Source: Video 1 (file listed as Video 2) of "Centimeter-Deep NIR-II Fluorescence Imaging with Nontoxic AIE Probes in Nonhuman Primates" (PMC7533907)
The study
The authors make a fluorescent probe, TTB dye packed in DSPE-PEG2000 nanoparticles about 35 nm across, that emits in the second near-infrared window (NIR-II, 1,000–1,700 nm). They test its safety and its use for imaging in cynomolgus monkeys.

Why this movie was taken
To record the probe in the circulation after intravenous injection (2 mg per kg). If it is Video 1, the view is the forearm of a living adult monkey, hair removed. Single greyscale panel; brightness reports probe fluorescence (808 nm excitation, 1250 nm long-pass filter, 200 ms exposure). Recorded at 5 frames per second; playback speed is not stated and no clock is printed. Scale bar 5 mm.

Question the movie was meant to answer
Where does probe fluorescence appear in the imaged region after injection, and how does it change with time?

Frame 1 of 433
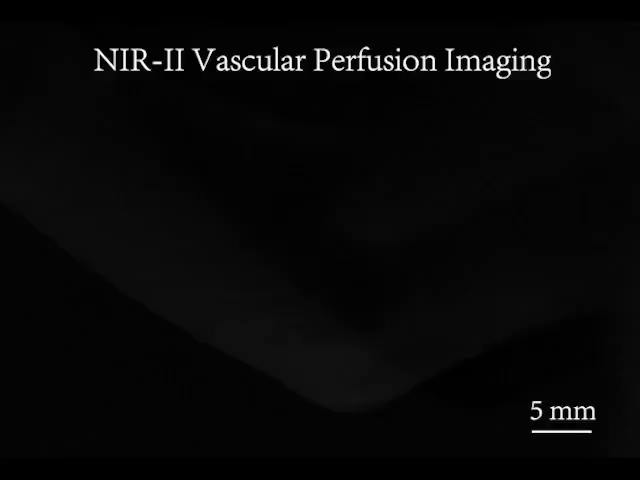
The limb being filmed is a living monkey's, probably the forearm bent at a joint, since the tissue edge runs down to a blunt corner and turns back up. Its arteries carry blood from the heart into arterioles and capillaries in muscle and skin, and superficial veins just under the skin return it. In primates, a dye injected into a vein must pass through the right heart, lungs and left heart before any limb artery receives it, so arteries should normally fill before veins, unless the injected vein itself drains through the view.

The TTB nanoparticles, about 35 nm across and coated with PEG, are too large to cross most continuous capillary walls quickly. They should therefore act at first as a label for plasma, and their arrival, filling order and persistence should report perfusion. Long-wavelength emission scatters less in tissue, which helps in seeing vessels beneath skin.

At present the vessels hold no detectable probe: no branching or linear signal stands out. The limb is only slightly brighter than its surroundings, most along its margin, probably from leaked excitation light or weak tissue autofluorescence. This is the pre-arrival baseline, although the frame cannot tell whether the injection has already begun.

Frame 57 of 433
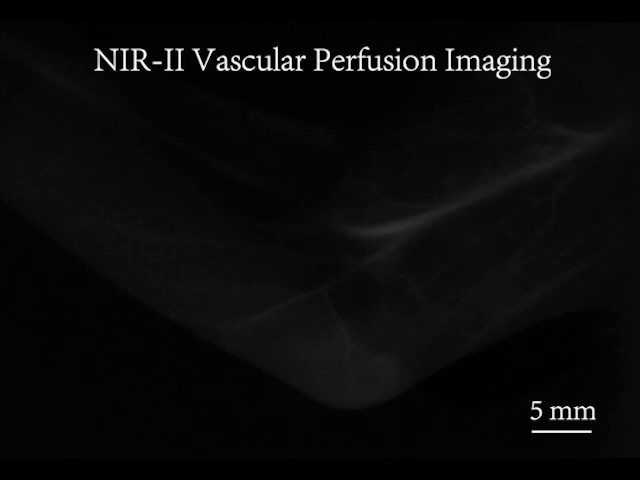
Circulating blood has now brought the probe into the limb, and a main vessel filled before everything else. This trunk shows as a trace by frame 5 and clearly by frame 9, along about 20 mm with no front moving along it, brightest near the bend. An oblique branch crossing the bend follows by about frame 16. A forked end, a twig toward the blunt corner and an irregular network beside the trunk emerge by frames 20–30.

Trunk-before-branches order fits an artery, with smaller or slower vessels receiving probe afterwards, and argues against direct drainage from the injected vein. The brightness curves differ too: the trunk near the bend jumps within the first few exposures and then nearly pauses until about frame 40, whereas the oblique branch climbs steadily. The branch is therefore not simply a dimmer copy of the trunk; it may be a vein or a slowly filled artery.

The movie renews its image only about every third frame; if each new image is one 200 ms exposure, this interval lasts about 3.5 s. Soft bands in the other limb segment suggest deeper vessels filling there. Tissue between vessels beside the trunk roughly doubles in brightness, probably from unresolved capillaries and scattered light.

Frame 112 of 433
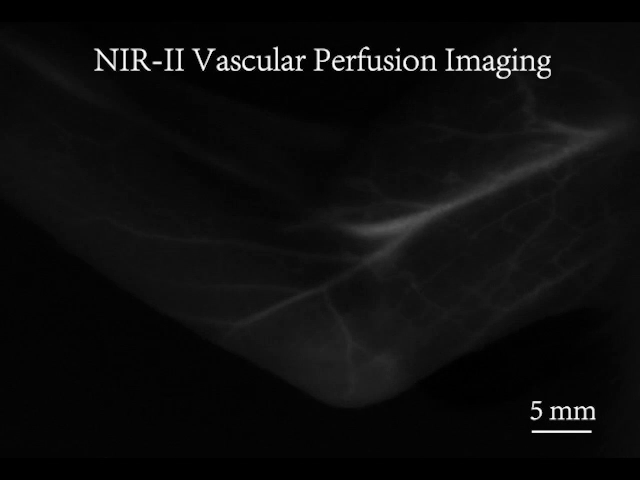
Circulating probe is now filling much more of the limb's small-vessel bed, while the main trunk keeps brightening with no sign of washout. After little change up to about frame 66, the twigs beside the trunk sharpen into a linked mesh by frames 94–112. The twig toward the blunt corner extends, and long thin vessels from the other limb segment become traceable toward the bend. They brighten in place, without a visible moving front, so probe concentration in the blood is probably still rising.

The trunk changes differently along its length. Near the bend it stays about 0.9 mm wide, but its middle stretch narrows from about 1.2 to 1.0 mm as the oblique branch, which clearly joins it there, brightens. A single vessel filling more strongly should not look narrower. A sharper superficial vessel, continuing from the oblique branch over a softer, deeper early vessel, would explain this, and an artery with a vein beside or above it is a common arrangement in limbs.

Tissue between mesh vessels also brightens, by nearly half, over these roughly 3.4 s. It rises together with the vessels and their edges stay distinct, so labelled blood in unresolved capillaries and scatter explain it more readily than leakage.

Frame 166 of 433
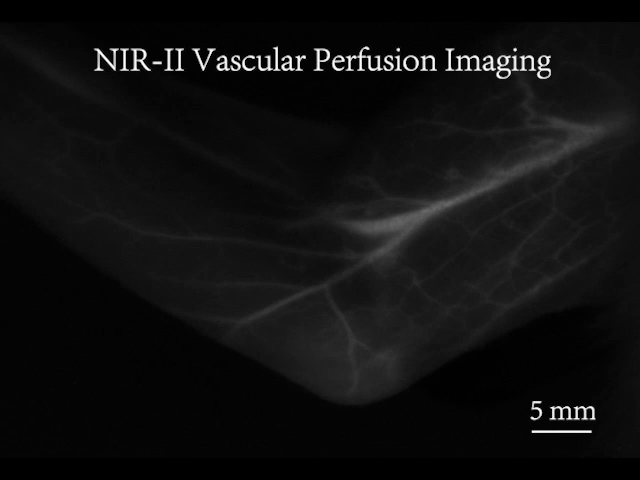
The limb's vessels now separate by timing. The early trunk, at the bend and at its far end, rises to about frame 131 and then stalls until frame 166, with a dip of roughly a tenth in its contrast over surrounding tissue. The oblique branch, the trunk's middle stretch and the mesh rise longer, to about frame 145–150, before they too slow. Blood entering the trunk has therefore stopped gaining probe while the other vessels are still catching up.

That is the order expected of an artery and of vessels downstream of it. It makes the early trunk probably an artery and the slower set probably superficial veins, although slow arterial branches could also lag. The stall may be the end of a first bolus or a pause in the injection; injection rate, dispersion and recirculation all shape an arterial curve (PMC7282620).

Faint links beside the trunk become closed polygons, mostly about 1.5–4 mm across, and a similar mesh emerges in the other limb segment. Such loops suit a skin or subcutaneous plexus and were probably perfused already, becoming visible as labelled plasma replaced unlabelled plasma. Tissue inside them brightens by about 40%, in step with the vessels, which suggests capillary blood and scatter rather than leakage.

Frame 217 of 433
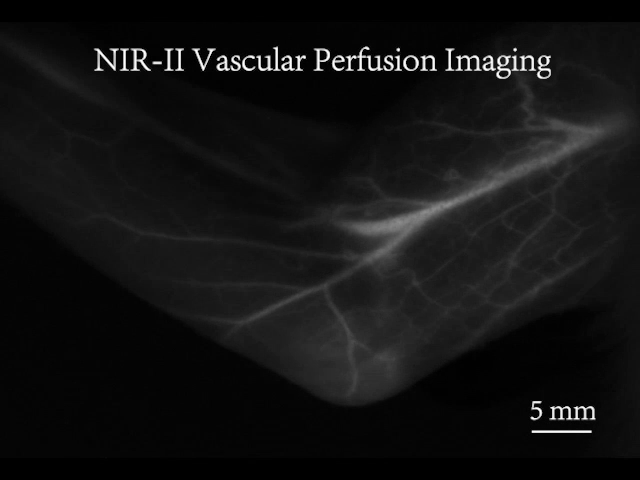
A second wave of probe reaches the limb. The early trunk, which had stalled, starts rising again at about frame 170 and gains roughly a third in contrast by frame 217, most of it by frame 194. The oblique branch, the middle stretch of the trunk and the mesh follow and also gain a third or more, but they reach comparable fractions later and are still climbing at frame 217. The broad, soft-edged vessel in the other limb segment keeps closer time with the early trunk than with the thin vessels around it.

The same sequence has now occurred twice: early trunk first, superficial network afterwards. This strengthens the reading of an artery, with a deep artery continuing into the other segment, and of a slower set that is probably venous. Recirculation alone would normally give a smaller second wave than the first pass, and this one lifts the signal well above the first shoulder, so a continued or second push of the injection is the likelier cause.

Tissue inside the mesh polygons brightens by about a quarter along with the vessels, and vessel edges stay distinct, so it still reads as capillary blood and scatter rather than leakage. The interval lasts about 3.2 s at one exposure per new image.

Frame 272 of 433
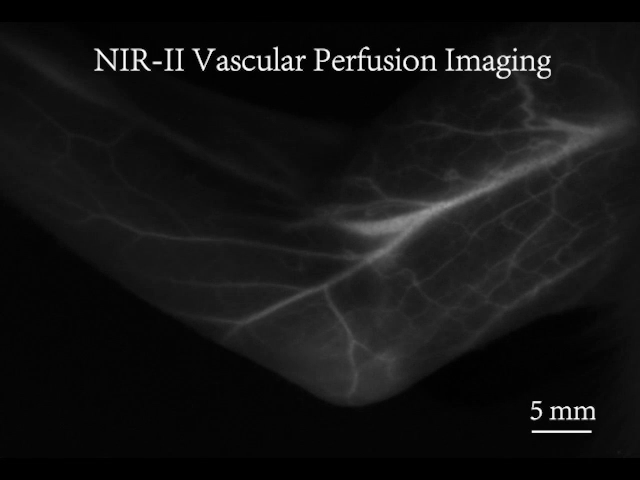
The limb's arterial supply has levelled off while the slower vessels finish filling. The early trunk, near the bend and at its far end, gains only a few percent from frame 217 to 272. The oblique branch and the trunk's middle stretch still gain about 15–20% in contrast, as do the mesh and the long thin vessels of the other limb segment. No vessel fills along a moving front.

Small calibre does not explain the lag, because the oblique branch and the middle stretch are among the brightest vessels in view yet fill as late as the finest ones. Probe entering by the artery has reached a stable concentration first, and the blood in the slower set is approaching it, as expected when veins collect blood from routes of different length. By about 17 s, if each new image is one exposure, plasma in the two sets probably differs little, so remaining brightness differences mostly reflect blood volume and depth beneath the skin.

Tissue in the polygons stops brightening by about frame 250 and vessel edges are distinct. Steady leakage should have kept raising it, but seconds are too short to judge slow loss.

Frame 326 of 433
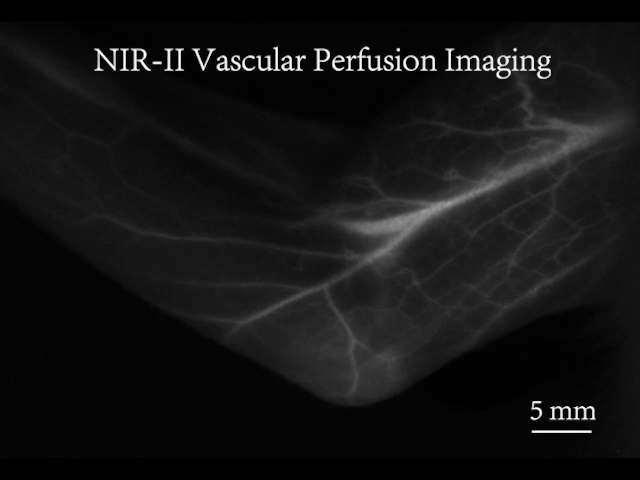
The limb's circulation reaches its plateau. From frame 272 to about 290 the oblique branch and mesh gain a last few percent, and then the trunk, branch and fine vessels all keep the same contrast to frame 326. There is no washout over about 3.4 s. This fits plasma that is now evenly labelled; PEG-coated particles are typically cleared by liver and spleen over hours, too slowly to show here.

With filling over, layout can be set beside the earlier timing. The late-filling vessels form one tree: the oblique branch, the twig from the blunt corner and the long thin vessels converge near the bend onto the middle stretch of the trunk. That suits superficial veins draining toward a collecting vein which overlies the early trunk. In baboons, superficial forelimb veins connect with deep veins through a large perforator in the cubital fossa (PMC6800957), so a vein joining deep companions near an elbow would not be unusual. The early trunk beneath is probably the artery, perhaps the brachial if this is an elbow. Flow direction itself is not seen.

Vessel edges are distinct and tissue in the mesh does not brighten further, so there is still no visible leakage.

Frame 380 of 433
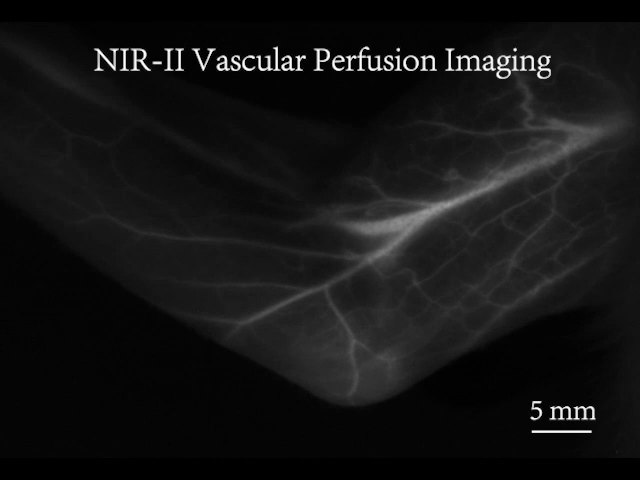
The limb's circulation remains at its plateau: the trunk, oblique branch and mesh keep the same layout, and their contrast over surrounding tissue stays within about 1–2%, with no new vessel filling and no washout.

Vessel widths also hold steady, at about 0.9–1.1 mm for the trunk and 0.7 mm for the oblique branch, so no resolvable constriction or dilation is redistributing blood between them. Once plasma is evenly labelled, however, moving blood no longer creates contrast. The steady signal now reports mainly labelled blood volume, and slow or even stopped flow could look similar for a short time. Filling was the phase that demonstrated perfusion and separated the early, probably arterial, trunk from the later superficial vessels.

Tissue inside the mesh, itself moderately bright from capillary blood and scatter, does not rise relative to the vessels, again showing no visible leakage over about 3.4 s at one exposure per new image.

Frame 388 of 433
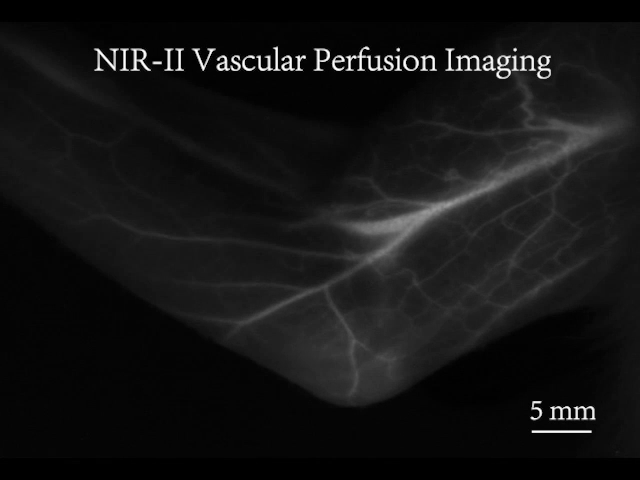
The limb's circulation does not visibly change over this interval, which holds only two or three new images, about 0.5 s at one 200 ms exposure each. The trunk, oblique branch and mesh keep their layout, width and brightness within frame-to-frame flicker. Plasma in these vessels remains labelled, with no new filling, washout or visible leakage.

An interval this short holds less than one heartbeat at the rates measured in anaesthetised macaques, about 78–102 beats per minute (PMC11180203), so the lack of rhythmic widening says nothing about artery or vein. Even over longer stretches a pulse would be hard to see: the trunk is roughly 1 mm across, an artery of that size typically widens by only several percent per beat, about one pixel or less here, and the exposure would blur much of it. Timing during filling, not pulsation, is what points to an artery in the early trunk.

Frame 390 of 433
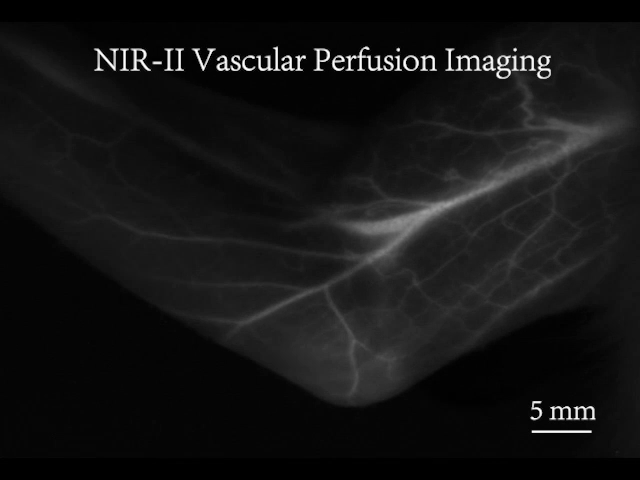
The limb's circulation shows no biological change over this interval, which contains a single new image and so lasts about 0.2 s or less. The trunk, its forks and the mesh keep their layout and width, and plasma in them stays labelled, with no new filling or visible leakage.

The limb as a whole steps up in brightness by about 2% in the last image, in the tissue as well as around the vessels, while the middle of the trunk slips by a similar amount. Blood could hardly gain or lose probe in opposite directions in neighbouring places within a fraction of a second, and no vessel changes calibre. A small excitation change or a video-encoding step is therefore the likelier cause, and neither change should be read as new delivery or as the start of washout.

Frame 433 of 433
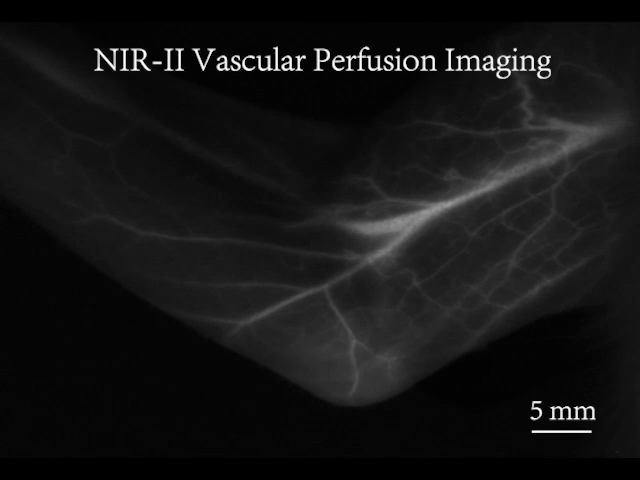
The limb's vessels end the recording still filled with probe-labelled plasma, with no new filling, change in calibre or visible leakage over the last 2.7 s or so, at one exposure per new image. The trunk, oblique branch and mesh keep their layout, and their contrast stays within about 2%, so there is no sign of clearance. Tissue brightness drifts by only about 1%, too little to read as leakage.

Over about 27 s, then, the probe appeared first in the trunk and next in the oblique branch and fine networks. It rose in two waves, each seen in the early trunk before the superficial set, and levelled off. This fits a plasma label that arrives by an artery, spreads through the limb's vessels, mixes through recirculation and stays mostly inside vessels. The early trunk is probably an artery, partly overlain by a superficial vein fed by the oblique branch; flow direction and the probe's eventual clearance are not settled here.

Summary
In a living monkey's limb, probably the forearm bent at the elbow, circulating blood delivers the TTB nanoparticles and plasma carries them through vessels that already exist. The file renews its image only every 3.2 frames; times assume each new image is one 200 ms exposure, making the movie about 27 s long. No vessel is detectable at frame 1. The trunk is clear by about 0.5 s (frame 9) along its whole visible length, the oblique branch by about 1 s (frame 16), and twigs and a faint network by 1–3.5 s. A mesh resolves by 6–7 s and closed polygons by 9–10 s. Filling comes in two waves. The early trunk rises to about 8 s (frame 131), stalls until about 10.5 s (frame 170), rises again to near its final level by about 12–13 s and then holds. The oblique branch, the trunk's middle stretch and the mesh follow a similar course about 1–1.6 s later and level off by about 18 s (frame 290). The pattern then holds to the end without washout. The early trunk is probably an artery, partly overlain by a superficial vein that collects the late-filling tree.

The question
The movie answers this in good part. Fluorescence appears in the trunk, its branches, the polygonal mesh and thin or soft-edged vessels of the other limb segment. Tissue between vessels brightens too, about sixfold inside the mesh, in step with the vessels, as labelled capillary blood and scattered light would do. The time course is no vessels at frame 1, trunk by frame 9, branch by frame 16, fine networks by frame 57, a first shoulder at frames 131–166, a second rise from about frame 170, the trunk near its plateau by about 217 and the slower vessels by about 290, then a plateau to frame 433. The order of filling separates a probably arterial trunk from a probably venous superficial set. The movie does not settle arrival delay, since injection time is unmarked, nor flow direction, slow leakage or clearance. Absolute times depend on no exposures having been skipped.

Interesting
1. The single bright trunk appears to be two vessels. Its ends rise early and together, whereas its middle stretch sharpens and rises later, with the oblique branch. An artery under a superficial vein explains both, with moderate confidence; the branch's first trace only about half a second after the trunk is fast for passage through capillaries, so slow arterial branches remain possible. Doppler ultrasound, or a timed rapid bolus with faster imaging, would decide.

2. Filling pauses and resumes, and the second wave climbs well above the first. A two-step or continuing injection is likelier than recirculation alone, with moderate to low confidence. Recording the injection on the same clock, with arterial blood samples, would separate these.

3. Small vessels form closed polygons, mostly about 1.5–4 mm across, beside the trunk. The loops are clear, and their late filling favours veins without proving it. They could give blood alternative routes. Briefly compressing one link and watching a fresh bolus would test whether neighbours carry the flow.

